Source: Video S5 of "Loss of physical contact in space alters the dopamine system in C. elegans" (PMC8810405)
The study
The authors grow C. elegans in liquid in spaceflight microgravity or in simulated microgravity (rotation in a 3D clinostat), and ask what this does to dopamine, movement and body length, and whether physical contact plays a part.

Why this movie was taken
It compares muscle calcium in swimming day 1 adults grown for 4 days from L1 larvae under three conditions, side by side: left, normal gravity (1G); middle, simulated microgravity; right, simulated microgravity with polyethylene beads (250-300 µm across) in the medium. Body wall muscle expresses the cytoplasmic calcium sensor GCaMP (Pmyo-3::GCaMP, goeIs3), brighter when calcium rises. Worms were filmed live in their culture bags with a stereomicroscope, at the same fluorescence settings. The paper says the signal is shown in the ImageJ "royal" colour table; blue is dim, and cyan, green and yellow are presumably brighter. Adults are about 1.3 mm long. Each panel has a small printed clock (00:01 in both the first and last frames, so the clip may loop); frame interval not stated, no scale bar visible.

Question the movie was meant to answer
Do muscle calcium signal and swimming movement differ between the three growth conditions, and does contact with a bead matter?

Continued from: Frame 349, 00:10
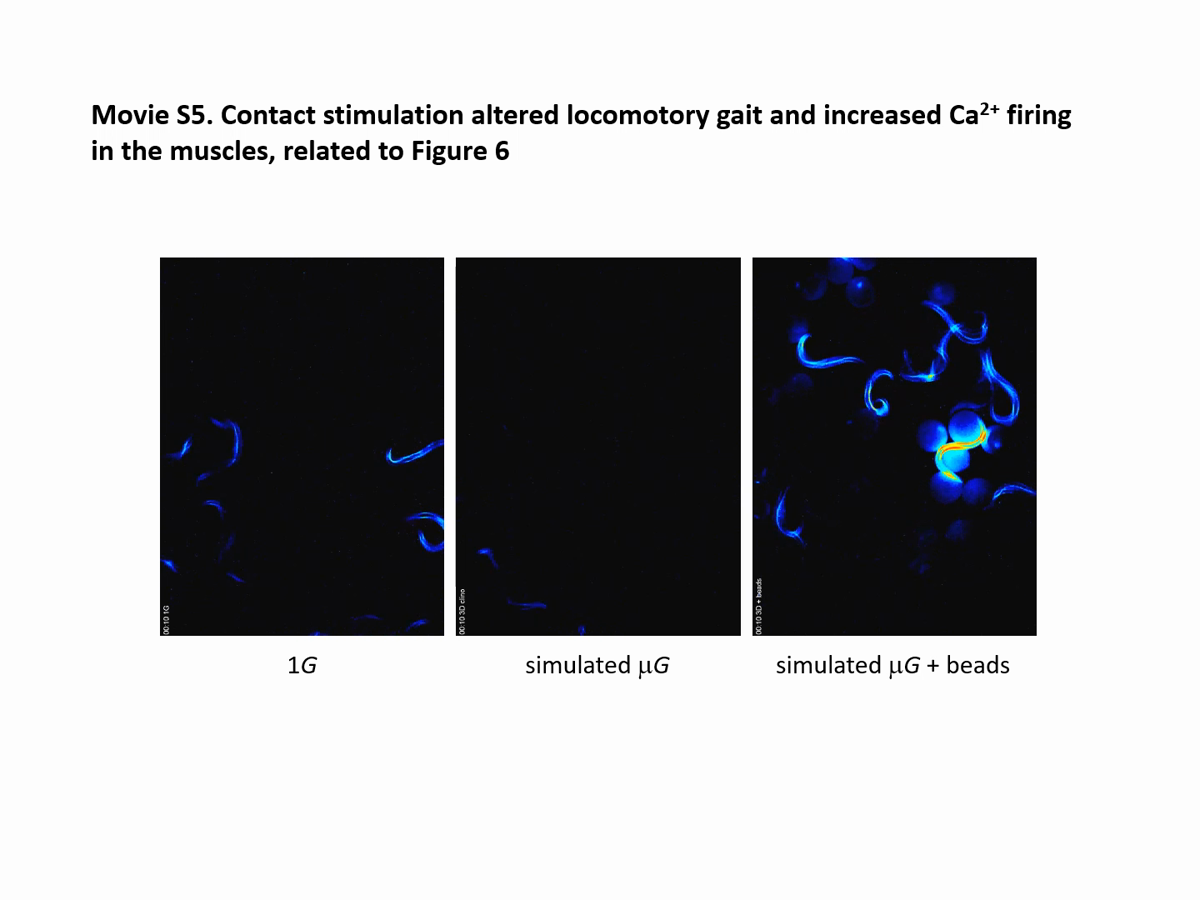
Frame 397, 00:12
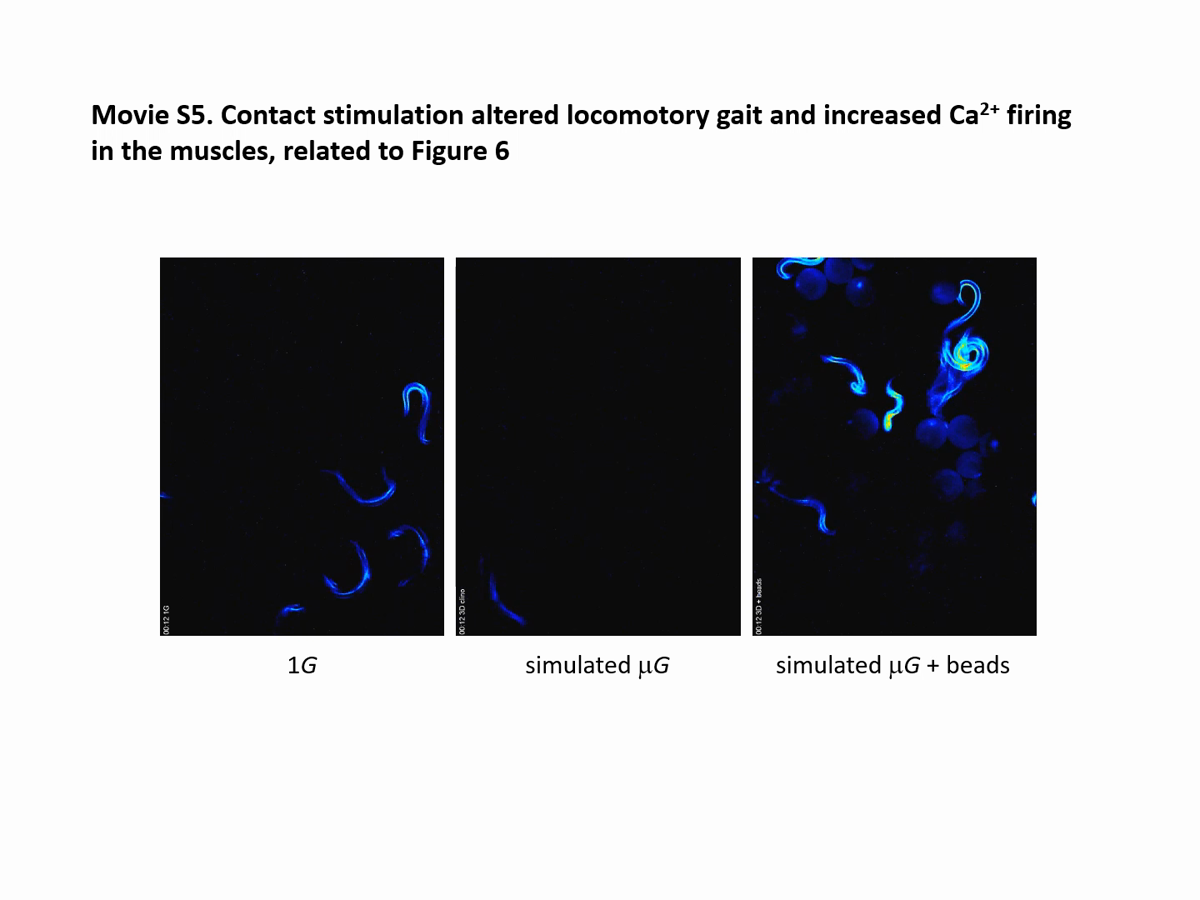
The motor circuits carry the bright threaded worm out of the beads, and its muscle signal falls stretch by stretch as each part leaves them. While it slides past the upper bead, the middle of the body, flanked by beads, stays hot, whereas the end that already projects into free liquid is dim; soon only a spot at the bead's edge remains, and it probably joins the dimmer, tangled worms above. The trailing end dims markedly within one image, about 0.13 s, as it clears the lower bead. GCaMP3 releases calcium several times more slowly (PMC4630588, PMC4277086), so most of this brightness belonged to the place rather than to the muscle: bead-scattered or focused light is now the better explanation, although a smaller rise in calcium under load may lie beneath it.

A smaller-looking worm winds into a tight, intense coil near a separate bead, then opens into a short S that stays bright, especially at one end. Self-overlap no longer explains that signal, although tilting in depth could concentrate it, and contact is uncertain. The spiral above the beads has an intense core where bodies stack.

The 1G worms pass through C shapes and hooks at moderate signal, while a simulated-microgravity worm bends and straightens, still faint, so active bending alone does not produce high signal.

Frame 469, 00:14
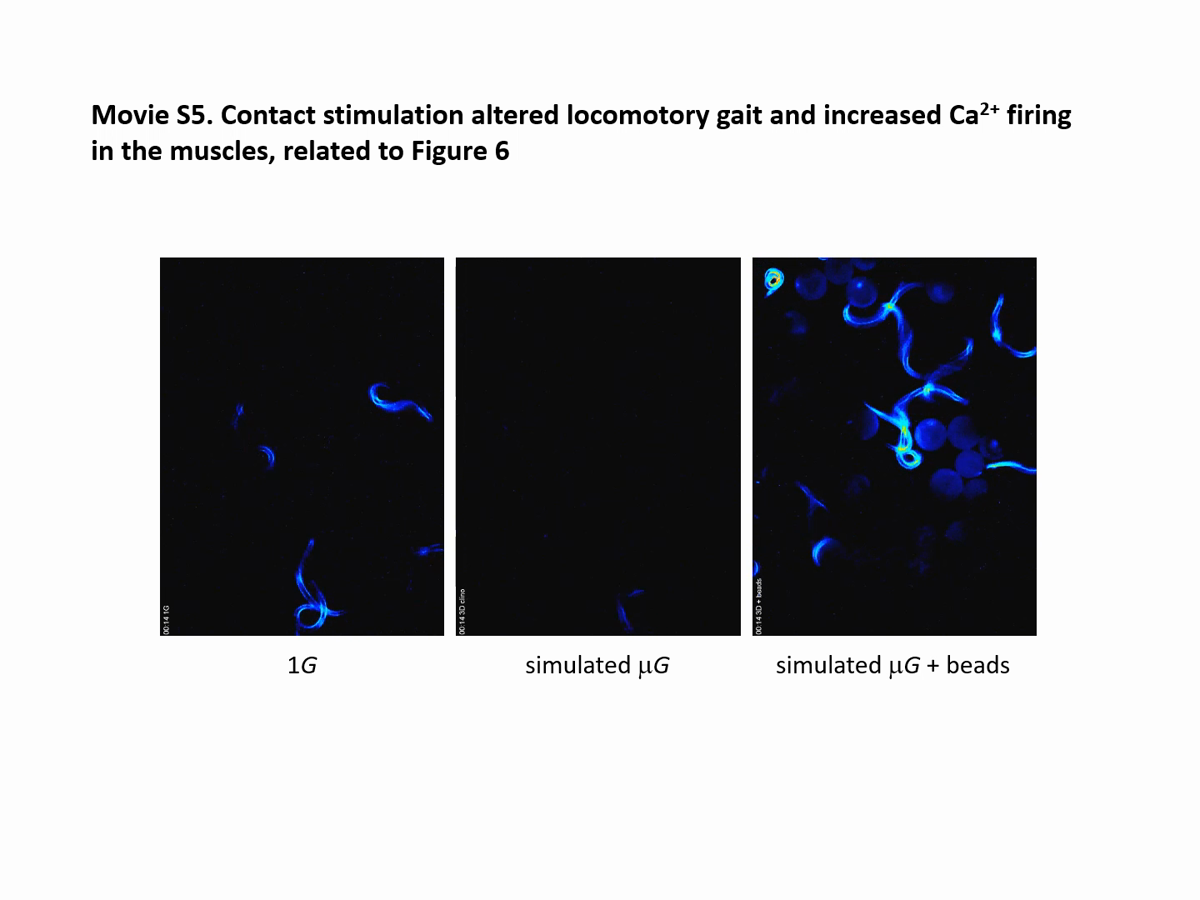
Motor circuits repeatedly tighten and release the bends, and the worms piled above the beads disperse. As the bright spiral there breaks up, its worms separate into open C and S shapes with moderate signal, confirming that stacked bodies made its core so intense.

At the edge, a bead-group worm with no visible bead touching it stays knotted and very bright, then unwinds to nearly straight. Its hottest signal disappears but the extended body stays bright, so some high muscle calcium probably persists without immediate contact or overlap. A lower worm, also clear of obvious beads, alternates between straight and hooked or looped at one end, suggesting brief, local contraction rather than whole-body coiling. Beside beads, other worms curl into bright rings, so contact may promote coiling but is not required for it.

One 1G worm passes through ring, C and S shapes at moderate signal. The simulated-microgravity worm leaves, and another enters later at the edge, bending but faint. The empty interval says nothing about calcium.

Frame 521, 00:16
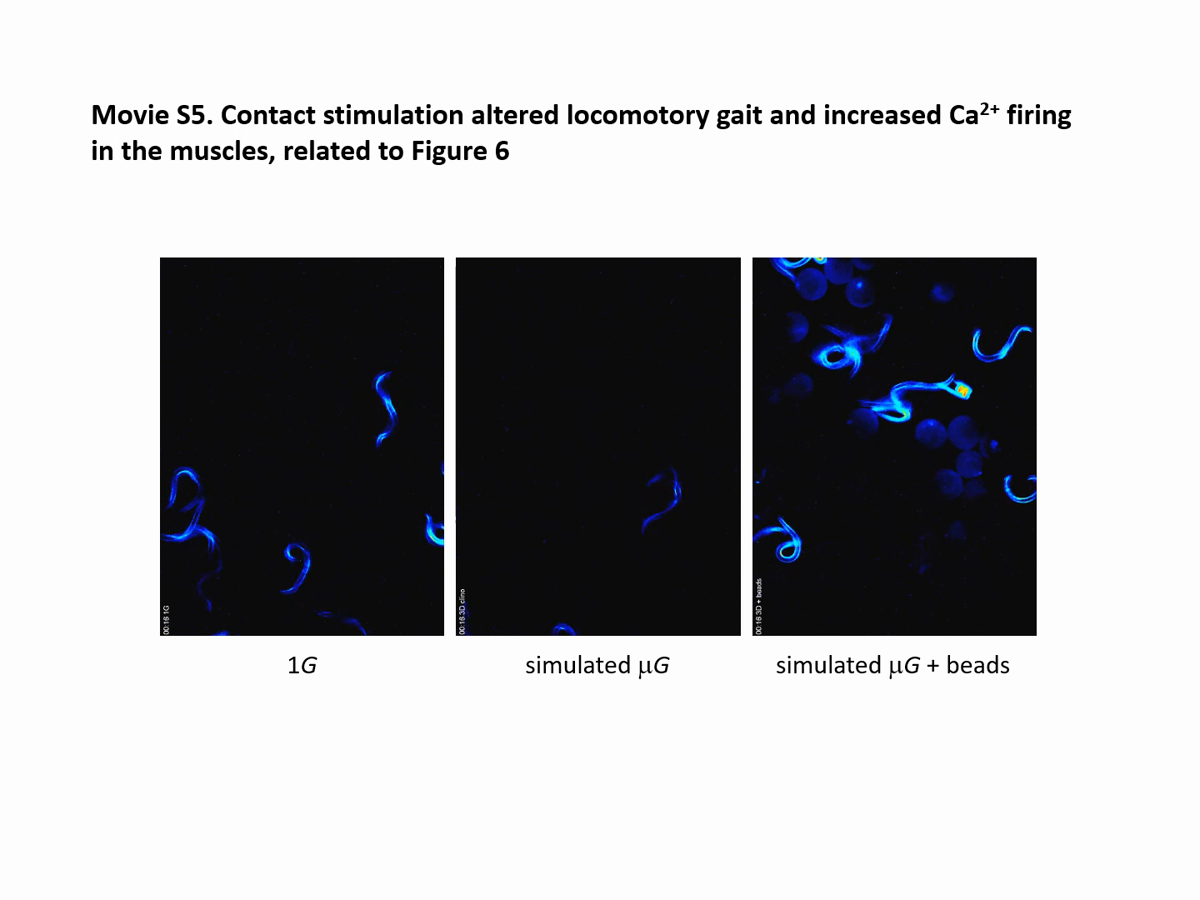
Motor circuits drive matching coil-and-release cycles in 1G and bead-group worms, but one bead-group worm holds its contraction much longer. A 1G worm winds from an S into a ring and then a small, intense knot, then opens into an S of moderate signal. A bead-group worm away from the beads does the same, so brief peaks of this kind come with coiling in either condition.

Out of the tangle above the beads, another worm folds into a compact, blunt-ended body and stays packed and intensely bright while its neighbours pass through several bends. Sustained muscle excitation probably holds that fold, though stacked tissue must add much of its brightness. No bead visibly touches it, but contact with neighbouring worms is possible and could also stimulate touch neurons.

The simulated-microgravity worm alternates between C shapes and shallower bends, remaining faint in clear view. It never coils here, so its lower signal may partly reflect shallower contraction.

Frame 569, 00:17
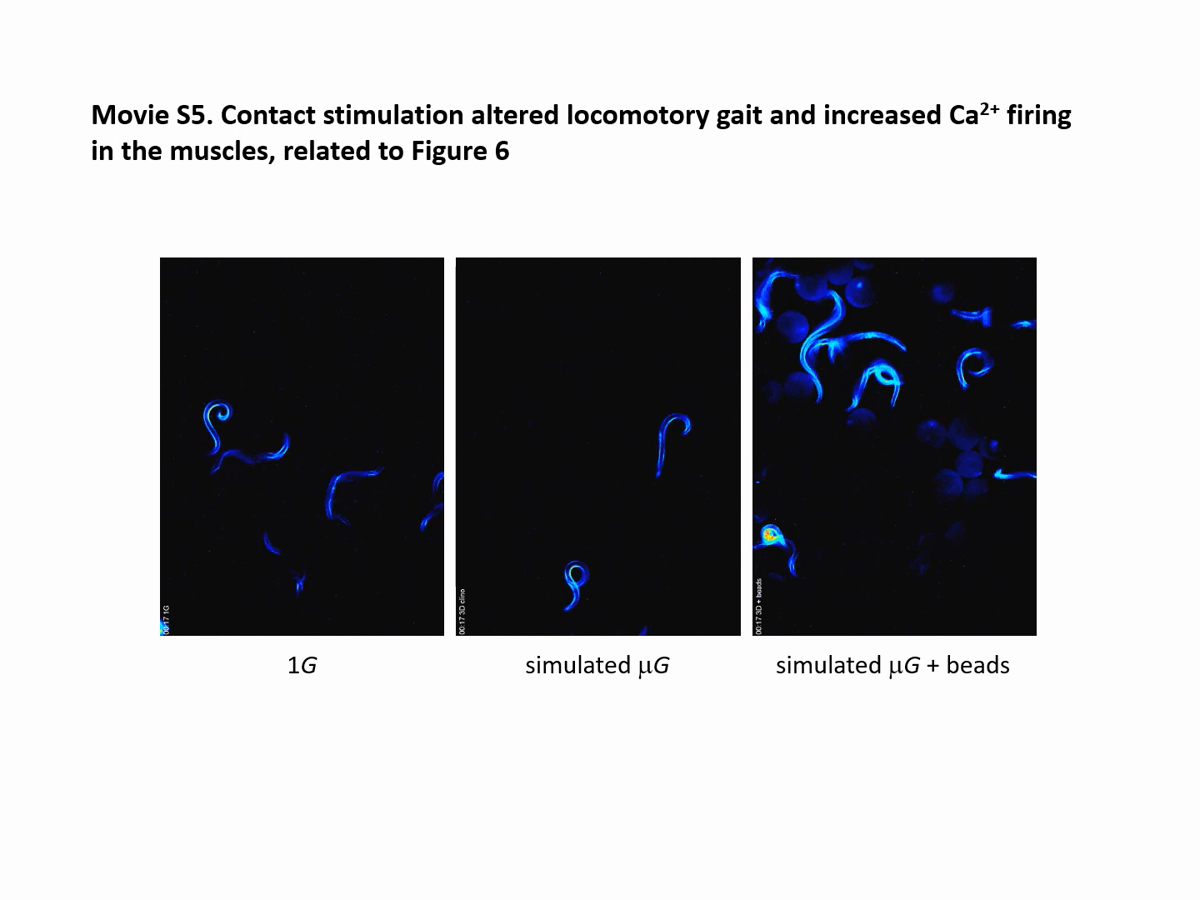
Motor circuits in two simulated-microgravity worms now produce deeper bends, and their muscle signal rises. One goes from faint, shallow bends to a hook with clearer muscle strips. Another swims in and closes from a C into a loop, reaching roughly the level of the open 1G worms. These animals can therefore bend deeply and raise muscle calcium, which supports shallow contraction as part of their usual dimness. Their strips also look sharper, so moving into focus may contribute. Neither forms the intense core of a tight coil, but neither winds as tightly.

With beads, the compact worm I described as holding its fold soon opens into a dimmer S, so that contraction was prolonged but reversible. Two neighbours coil and release, while a worm at the opposite edge unrolls, then winds into a small, intensely bright knot with no bead visibly touching it. Strong excitation and stacked muscle probably both contribute. The 1G worms keep looping and opening at moderate signal.

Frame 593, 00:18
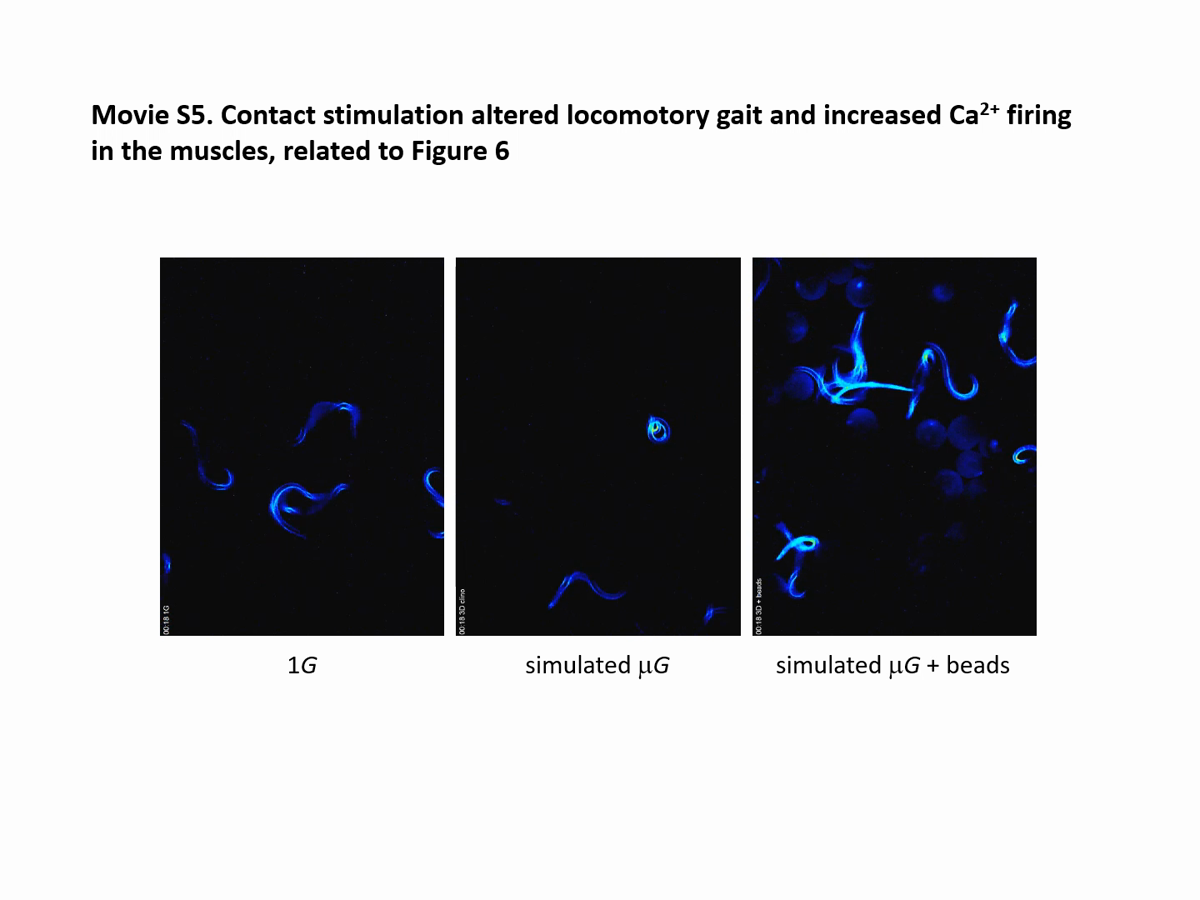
Motor circuits in a simulated-microgravity worm now drive the deep coiling seen in the other groups. From a hook it passes through a shallow, dim S and a C, then closes into a tight ring with a bright core, the strongest signal in this group so far. Its muscle can therefore still contract that strongly, though stacked tissue adds to the core. The core still falls short of the tight 1G rings seen earlier, and open worms of this group are dimmer than open 1G worms, so coiling less often can explain only part of their usual dimness; average calcium, GCaMP level or depth must supply the rest. The second worm holds its loop for most of the interval, then opens into a shallow wave and dims, as expected if calcium falls as the bend relaxes.

With beads, the bright knot unwinds and loses its core, but a hot spot soon appears at one body end as it crosses a neighbour, so local contraction and overlap cannot be separated. Worms above the beads converge into an intense tangle, then part, and their extended bodies remain brighter than the 1G worms, which bend at moderate signal. This again favours a lasting difference in calcium or GCaMP level.

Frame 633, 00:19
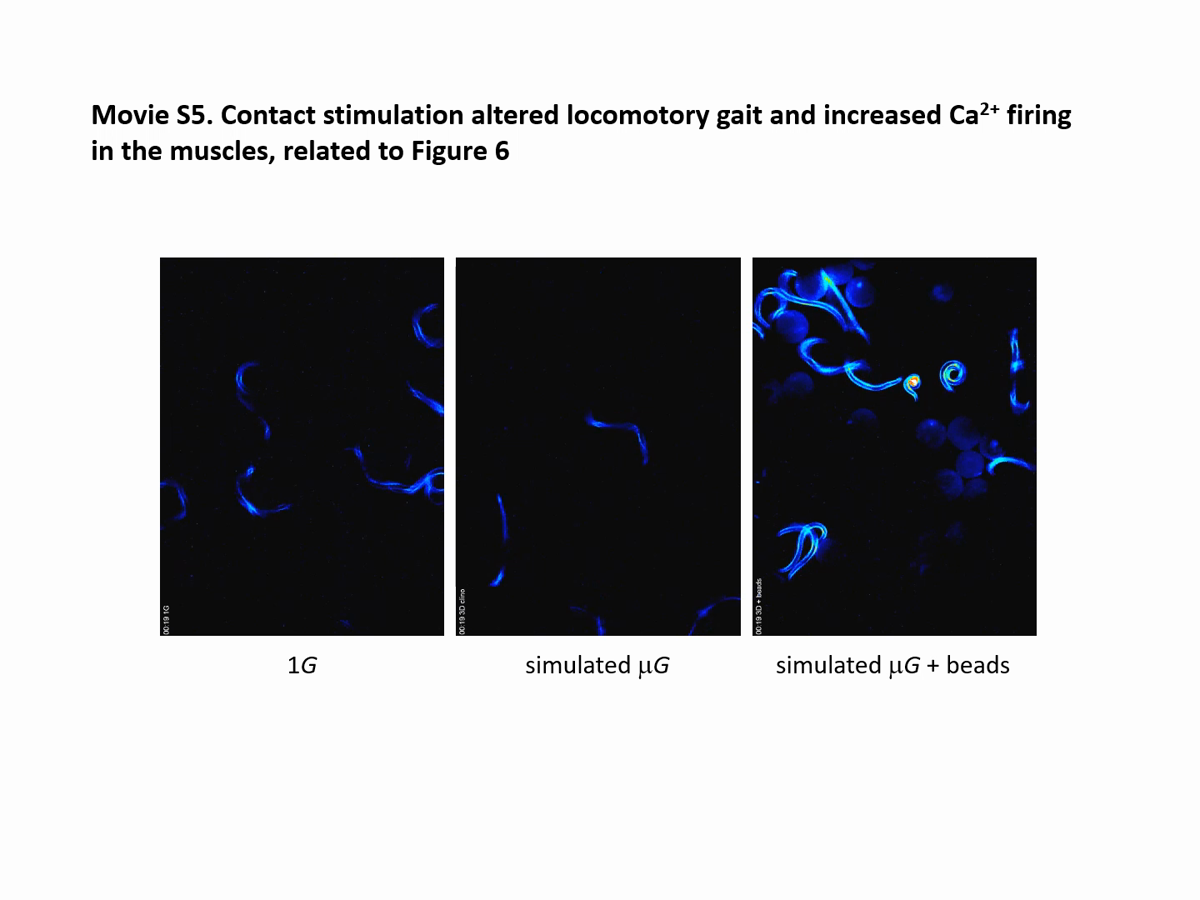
Motor circuits hold a deep contraction in one simulated-microgravity worm, then release it. Its bright ring persists for roughly half of this interval, opens into an S with modest signal at the bends, then fades to a faint, shallow wave. GCaMP abundance cannot change that fast in one animal, so the drop reflects falling calcium, lost overlap and perhaps a shift in depth. Other worms in this group stay dim with shallow bends.

With beads, a worm folds into a compact knot and stays wound, with the hottest signal of the interval, while its neighbour goes from ring to U to S to spiral. That spiral is far dimmer than the knot, so coiling alone does not set the peak; tighter stacking or stronger excitation probably does. No bead touches the knot, but neighbouring worms come close enough to provide contact. The tangle by the upper beads spreads into long bodies whose paired muscle strips remain brighter than those of the 1G worms, which cycle through C and S bends.

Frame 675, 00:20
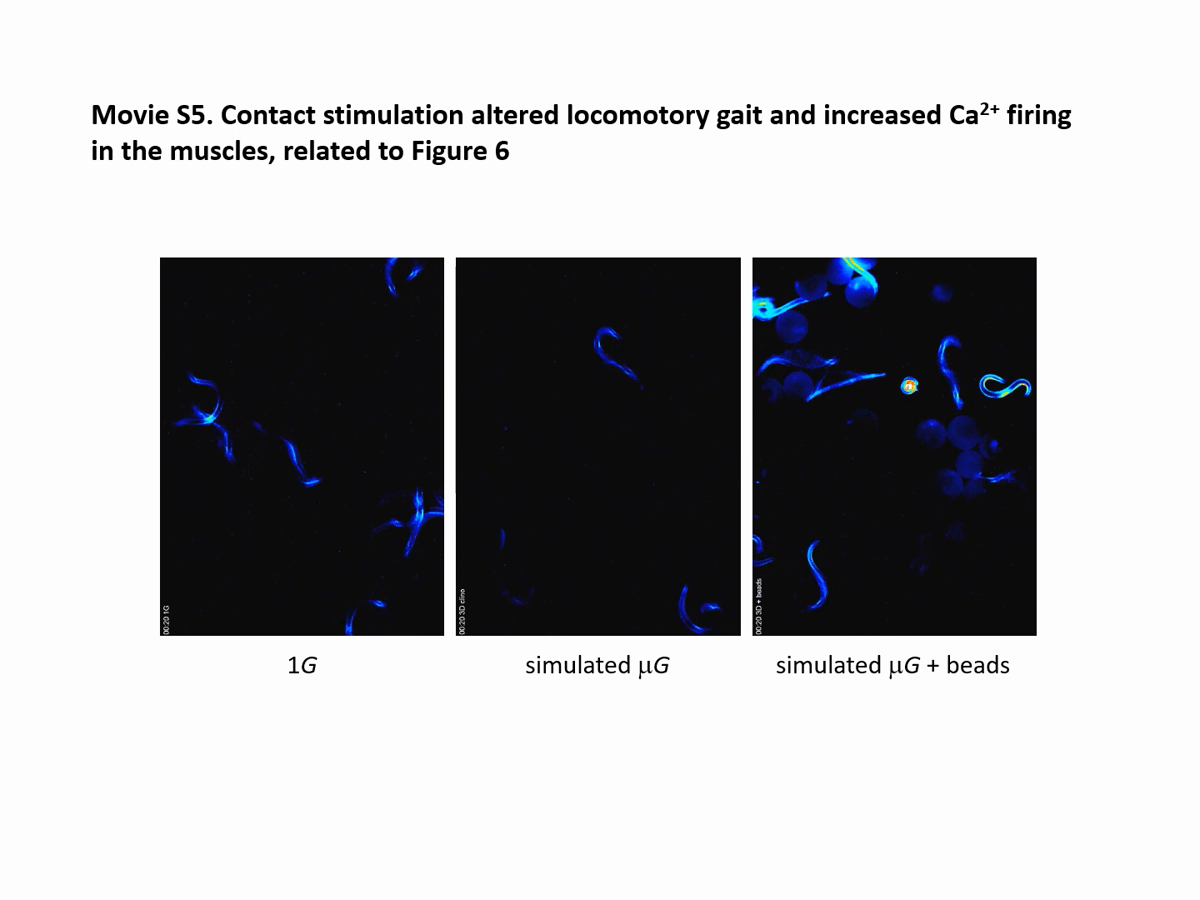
Motor circuits in the bead group show both patterns side by side: one worm holds its contraction while two neighbours complete a coil-and-release cycle. The compact knot stays wound and intensely bright throughout, so its muscle excitation is probably sustained. The looser spiral next to it winds tighter and its core approaches the knot's level, then it opens through an S into a shallow, much dimmer wave. That supports tightness, through stronger contraction and stacked tissue, as the main reason the knot had outshone it. The third worm winds up slightly later and opens into an S whose muscle stays fairly bright.

Among the upper beads, a worm in an open curve keeps high signal, again consistent with contact raising calcium, although glowing beads may add light. A 1G worm also coils and reopens, but its spiral stays moderate. The simulated-microgravity worms pass through S, C and hook shapes and remain faint, so bending there still comes with low signal.

